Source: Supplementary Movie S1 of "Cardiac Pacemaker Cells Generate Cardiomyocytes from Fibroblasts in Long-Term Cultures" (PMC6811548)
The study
The authors isolate sinoatrial node cells (the heart's pacemaker cells) from adult male guinea pigs with collagenase and elastase, plate the suspension at relatively low density in 35-mm dishes, and follow the node cells and the cells around them over weeks in culture. The starting suspension also contains atrial myocytes, most of which do not attach and are removed when the medium is changed.

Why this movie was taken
It is part of the basic description of these cultures. It is a single phase-contrast field in grey tones, with no fluorescent marker, and no drug treatment is mentioned. The text cites it alongside a still from about 1 week of culture; the caption gives only the movie number, so the culture age is inferred. No clock, scale bar or labels are visible in the frames supplied, and the frame interval is not stated. Individual cell types are not labelled.

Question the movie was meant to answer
What do the cells in and around a sinoatrial node cell look like at this stage of culture, and what movement, if any, do they show, where and with what timing?

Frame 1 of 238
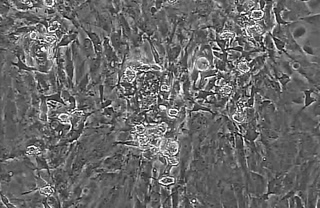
Sinoatrial node cells set the heartbeat by firing without a trigger: between beats, the funny current, calcium release from the sarcoplasmic reticulum and sodium-calcium exchange drift the membrane to threshold, and L-type calcium channels then fire the action potential. Calcium entry drives their sparse myofibrils, so a beating node cell should twitch rhythmically, and gap junctions can pass the impulse to coupled neighbours. Isolation strips away this tissue context, and over days in culture adult cardiac cells generally round up, then spread and remodel while fibroblasts proliferate around them. The movie asks which of these cells still move, and whether they move together.

Here the culture is already a crowded, mixed community. Broad, thin, well-spread cells form a near-continuous sheet, probably fibroblast-like, with slender spindle and branched cells threaded between them. In the middle, a densely granular cell or cluster sits among rounded, refractile bodies, which are probably poorly attached or dying cells and remnants of the digestion. The granular region is a candidate for the node cell, but phase contrast alone cannot identify it, and granularity could equally mean degeneration. The attached cells look spread and intact; one frame cannot show whether any of them is contracting, so this is the reference position for later movement.

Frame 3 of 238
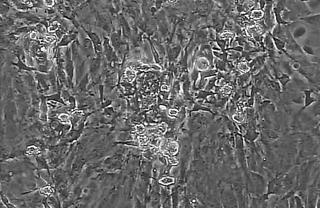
The central cells are mechanically quiet across this short step: the granular cluster, the large round cell to its side and the slender branched cells around it keep their outlines and spacing, with no shortening or tugging above the frame-to-frame flicker. Away from the cluster, on the side opposite the large round cell, a group of flattened cells around a refractile ring changes slightly along one curved edge. That is too little by itself to call a twitch.

Stillness does not show that the node cells are silent. A pacemaker cell spends much of each cycle in diastolic depolarisation, when the membrane drifts toward threshold but cytosolic calcium is still too low to engage the myofilaments, so the cell would look still in phase contrast. If these frames are at video rate, which is a guess, two frames span only a fraction of a beat. Equally, the cells in view may be non-contractile, or electrically active but too poor in myofibrils to twitch visibly. The fibroblast-like sheet would not be expected to crawl measurably in so short a time.

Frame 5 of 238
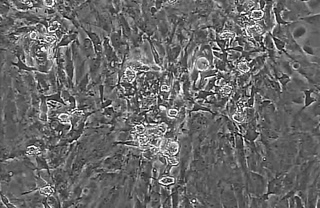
The granular central cell or cluster makes the first convincing movement, the start of a contraction. Its upper border holds steady at first, then in the last frame step moves toward the cluster's interior, so the crisp refractile margin blurs and tilts and the grains beneath it shift the same way. The small refractile cells at its flank move about as far as the margin, the spindle cells just beyond the margin about half as far, and the large round cell only slightly. The broad sheet farther off stays still, so a stage shift or general refocusing is unlikely, and the movement weakens with distance as passive pulling would.

So sudden and local a change fits a myocyte twitch better than crawling or degeneration. Probably an action potential opened L-type channels, calcium released from the sarcoplasmic reticulum engaged the myofilaments, and shortening drew in the attached neighbours. The flattened group on the side opposite the large round cell moves too, out of step: its curved edge settles while the centre starts to shorten. An atrial myocyte could twitch like the centre, and relaxation and regular repetition have yet to be seen, so automaticity remains open.

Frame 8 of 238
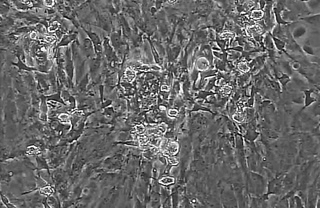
The granular central cell or cluster reaches full contraction and then relaxes, almost completing its first cycle. Its upper border moves farther in at frame 6, holds near that position at frame 7 and has recovered about two thirds of the way by frame 8, so its margin is again nearly crisp and level. Shortening took about two frame steps in all, and the cell stays more than half contracted for just under three frames. A quick shortening with a slower return is typical of a cardiac twitch, and the return argues against detachment or degeneration as the cause.

Underneath, repolarisation has probably closed the L-type channels while SERCA pumps calcium back into the sarcoplasmic reticulum and sodium-calcium exchange expels the rest, so crossbridges detach and the cell springs back elastically. In node cells that exchange current also helps drive the next diastolic depolarisation, but this movie cannot show it. The spindle cells beyond the margin and the large round cell go in and come back with the cluster, by smaller amounts, so they are probably tugged. The broad sheet stays still. One cycle does not establish rhythm.

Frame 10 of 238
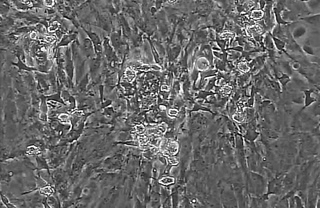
While the granular central cell or cluster finishes relaxing, a second group of cells contracts separately. The centre recovers the last third of its movement by frame 9 and is at rest by frame 10, its upper margin crisp and nearly level. On the side opposite the large round cell, flattened cells around a refractile ring draw in between frames 8 and 9 and are still contracted at frame 10: their upper parts and curved edge move toward one another, as in local shortening. The excursion is only a fraction of the central one. A small branched cell lying between the two groups is pulled toward the side group.

Opposite phases in neighbouring cells mean that the side group is not simply being dragged by the centre. It probably has its own myofilaments and its own calcium release, either self-excited or triggered after a delay. In the centre, cytosolic calcium has probably fallen below the level that engages the myofilaments. If it is a node cell, its membrane may already be drifting toward threshold, which cannot be seen here. Whether both sites repeat, and whether the delay between them stays fixed, would tell coupling from independence.

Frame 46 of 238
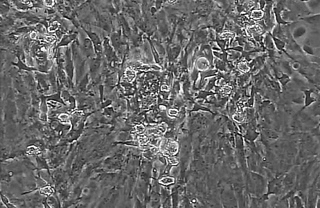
Three places in this culture now contract, each on its own timing. The granular central cell or cluster twitches four more times, starting near frames 14, 23, 32 and 40, about 8.9 frames apart. The flattened side group twitches five times, near frames 16, 23, 30, 37 and 45, about 7.2 frames apart, so it falls after the centre, then with it, then ahead of the next central beat. A third cell, rounded and bright-rimmed with a dark granular core, lies farther out at the edge of the field beside long spread cells. It contracts once, at about frame 13: its rim draws in from opposite sides and relaxes in a few frames.

With no stimulation mentioned, repetition at two unequal rates favours automaticity in both groups, probably with the funny current and sodium-calcium exchange returning each membrane to threshold. Neither group can be following the other beat for beat, so any electrical coupling between them is too weak to entrain them here. Node identity remains unproven, because an unseen cell could pace either group. The spindle cells next to the centre and the large round cell are tugged slightly with each central beat, while the broad sheet stays still. The centre returns to its resting shape each time, arguing against contracture.

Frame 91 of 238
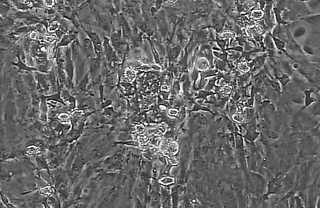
The granular central cell or cluster keeps beating at full strength, with no visible run-down or contracture. It twitches five times, starting near frames 49, 58, 67, 76 and 85, and the margin travels as far on the last beat as on the first. By the current frame it is relaxed, with its margin crisp and level again. Sustained beating implies that the cells restore calcium and ion gradients between beats, probably through SERCA, sodium-calcium exchange and the sodium-potassium pump.

The flattened side group makes six twitches in the same time, still about 7.3 frames apart, and again slides from following the centre to coinciding with it and moving ahead. Two steady rhythms that never lock fit two independent pacemakers better than one source with a conduction delay. The rounded, bright-rimmed cell at the field's edge contracts once more, near frame 55, some 42 frames after its last. Such a slow cell may be a weak pacemaker, or a myocyte in which calcium builds up until it is released spontaneously. The large round cell and spindle cells near the centre move only slightly and only with its beats, probably because they are pulled. Their small passive shift does not exclude electrical coupling.

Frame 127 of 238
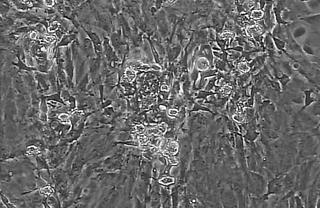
The granular central cell or cluster keeps beating, and neither its resting shape nor its twitch has visibly changed. It contracts four times, near frames 94, 103, 112 and 121, its margin moving in over about two frames and recovering over the next two or three. The last onset falls 116 frames and 13 cycles after the first one seen, so the mean spacing is still 8.9 frames. Such consistency makes irregular calcium waves from an injured cell less likely and favours a steady pacemaker, probably with the membrane and calcium clocks resetting each other every beat.

The flattened side group contracts five times, near frames 95, 103, 110, 117 and 125. Its second twitch coincides with a central beat, yet the two drift apart again at once, so a coincidence does not capture either rhythm. The rounded, bright-rimmed cell at the field's edge contracts near frame 119 after about 64 frames of rest, longer than its earlier pause, so its firing is irregular as well as slow. The unchanged central resting shape suggests that calcium is still being cleared fully in diastole. The sheet does not migrate detectably, and the large round cell is only tugged with the central beats.

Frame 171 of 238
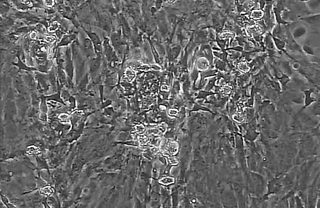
The granular central cell or cluster beats on at a steady pace, with no visible fatigue. It twitches five times, near frames 129, 138, 147, 156 and 165, and the last onset falls 18 cycles after the first, still 8.9 frames apiece. At rest its margin, grains and flanking refractile cells look almost as they did at the previous time point. The cluster therefore probably remains firmly anchored, so each shortening stores elastic strain that helps restore its length, while ATP supply keeps pace with crossbridge cycling and ion pumping.

The flattened side group contracts six times at its own faster pace, and neither site recruits or slows the other. The rounded, bright-rimmed cell at the field's edge does not contract at all in this interval, so it is not being driven even occasionally by either neighbour's many beats. Probably its membrane depolarises too slowly, or its calcium store refills too slowly, to fire more often. The large round cell and the spindle cells near the centre follow the central beat by small amounts that fade with distance, as adhesion to a shortening cell would predict. What links the sites electrically, if anything, remains unseen.

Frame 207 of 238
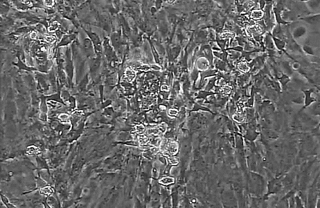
The granular central cell or cluster contracts four more times, near frames 174, 183, 192 and 201, as strongly as before and without a missed beat. The latest twitch blurs and tilts its upper margin at about frame 201, peaks near frame 202 and has recovered by about frame 205. There is no sign of contracture, fatigue or detachment. If calcium were accumulating, resting tone should creep up and leave the margin drawn in, so its stable position suggests that SERCA and sodium-calcium exchange still balance calcium entry.

The flattened side group contracts five times in the same interval, still faster than the centre and unlocked from it. The rounded, bright-rimmed cell at the field's edge contracts once, near frame 173, after about 54 frames of rest. That twitch starts within about a frame of a central one, but dozens of other central beats have not triggered it, so the match is probably chance. The large round cell and nearby spindle cells shift slightly with each central beat, probably pulled, and the broad sheet holds its shape and contacts. Three contractile sites therefore share this field, each probably with its own trigger.

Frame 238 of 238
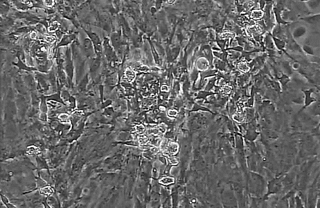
The granular central cell or cluster begins another contraction as the movie ends. After twitches starting near frames 210, 219 and 228, its upper margin sharpens by about frame 231, stays crisp and nearly level for several frames, then moves in again at about frame 237 and is still displaced in the last frame. These intervals are 9.0 frames each, and the last onset falls 26 cycles after the first. Such regularity suggests stable pacemaking, with the funny current and calcium-driven sodium-calcium exchange probably returning the membrane to threshold each time. The small rounded cells at its flank move clearly with the beat, nearly as far as the margin, so they lie on or are attached to the shortening cells.

The flattened side group contracts four times, the last near frame 233, still at its faster pace. The rounded, bright-rimmed cell at the field's edge contracts a fifth and last time, near frame 219, after about 46 frames. The three sites thus end as they began, unsynchronised. Node identity still needs markers or electrical recording, since atrial myocytes could account for some of them. The spindle cells and large round cell near the centre are tugged slightly, and the broad sheet does not visibly migrate.

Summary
A beating heart cell cycles between electrical recovery and a calcium-triggered twitch. In a node cell, the funny current and sodium-calcium exchange bring the membrane to threshold. L-type channels then admit calcium and the myofilaments shorten, and calcium removal lets the cell recoil. These molecular steps come from other work.

Here three separate sites contract. The granular central cell or cluster twitches 27 times, from about frame 5 to frame 237, every 8.9 frames with none missed. Each twitch rises over about two frames, recovers over two or three and then rests. Its excursion stays within about 6% of its mean and its resting position holds, so there is no sign of fatigue or contracture. A flattened group on the side opposite the large round cell relaxes from an earlier twitch as the movie opens, then contracts 32 times, every 7.3 frames. A rounded, bright-rimmed cell at the field's edge contracts only five times, near frames 13, 55, 119, 173 and 219, at irregular intervals of 42 to 64 frames. Spindle cells near the centre and the large round cell shift slightly with each central beat, probably pulled. The broad sheet stays still.

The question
The movie answers most of it. It shows a crowded culture in which granular and rounded cells lie among spindle cells and a spread, probably fibroblast-like sheet. Movement is rhythmic contraction in place, with no migration. It occurs at three sites that are not synchronised: two regular rhythms of different period and one slow, irregular one. Frames 3–10 show a full central cycle and, as it ends, the start of a side-group twitch. The movie cannot show which cells are node cells, atrial myocytes or fibroblasts, whether each rhythm starts in the cell that moves, or the rate in beats per minute.

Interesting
1. The central and side rhythms slide through every phase of each other without locking, although a small branched cell between them moves with both (confident). They probably have separate pacemakers and little electrical coupling. In rat cultures, fibroblasts can connect cardiomyocytes electrically and let them beat together (PMC3123623), so a bridge need not be silent. Dual-site voltage recording, dye transfer and connexin staining would test it.

2. The central beat interval varies by under 1%, if the frame rate was constant. Single guinea pig node cells under patch clamp vary by about 2% (PMC4062511). The centre may therefore be a coupled group that averages out each cell's noise (a guess). The slow edge cell may be a weak pacemaker or an atrial myocyte with spontaneous calcium release. Calcium imaging with funny-current block or ryanodine would separate these.

3. At each central beat the upper margin moves in while the lowest rounded bodies move slightly the opposite way, so the region between them shortens by roughly 2% (fairly confident). Beyond the margin the movement fades gradually over the spindle cells rather than stopping, as expected if they are stretched by attachment. Traction-force imaging and sarcomere staining would locate the force.

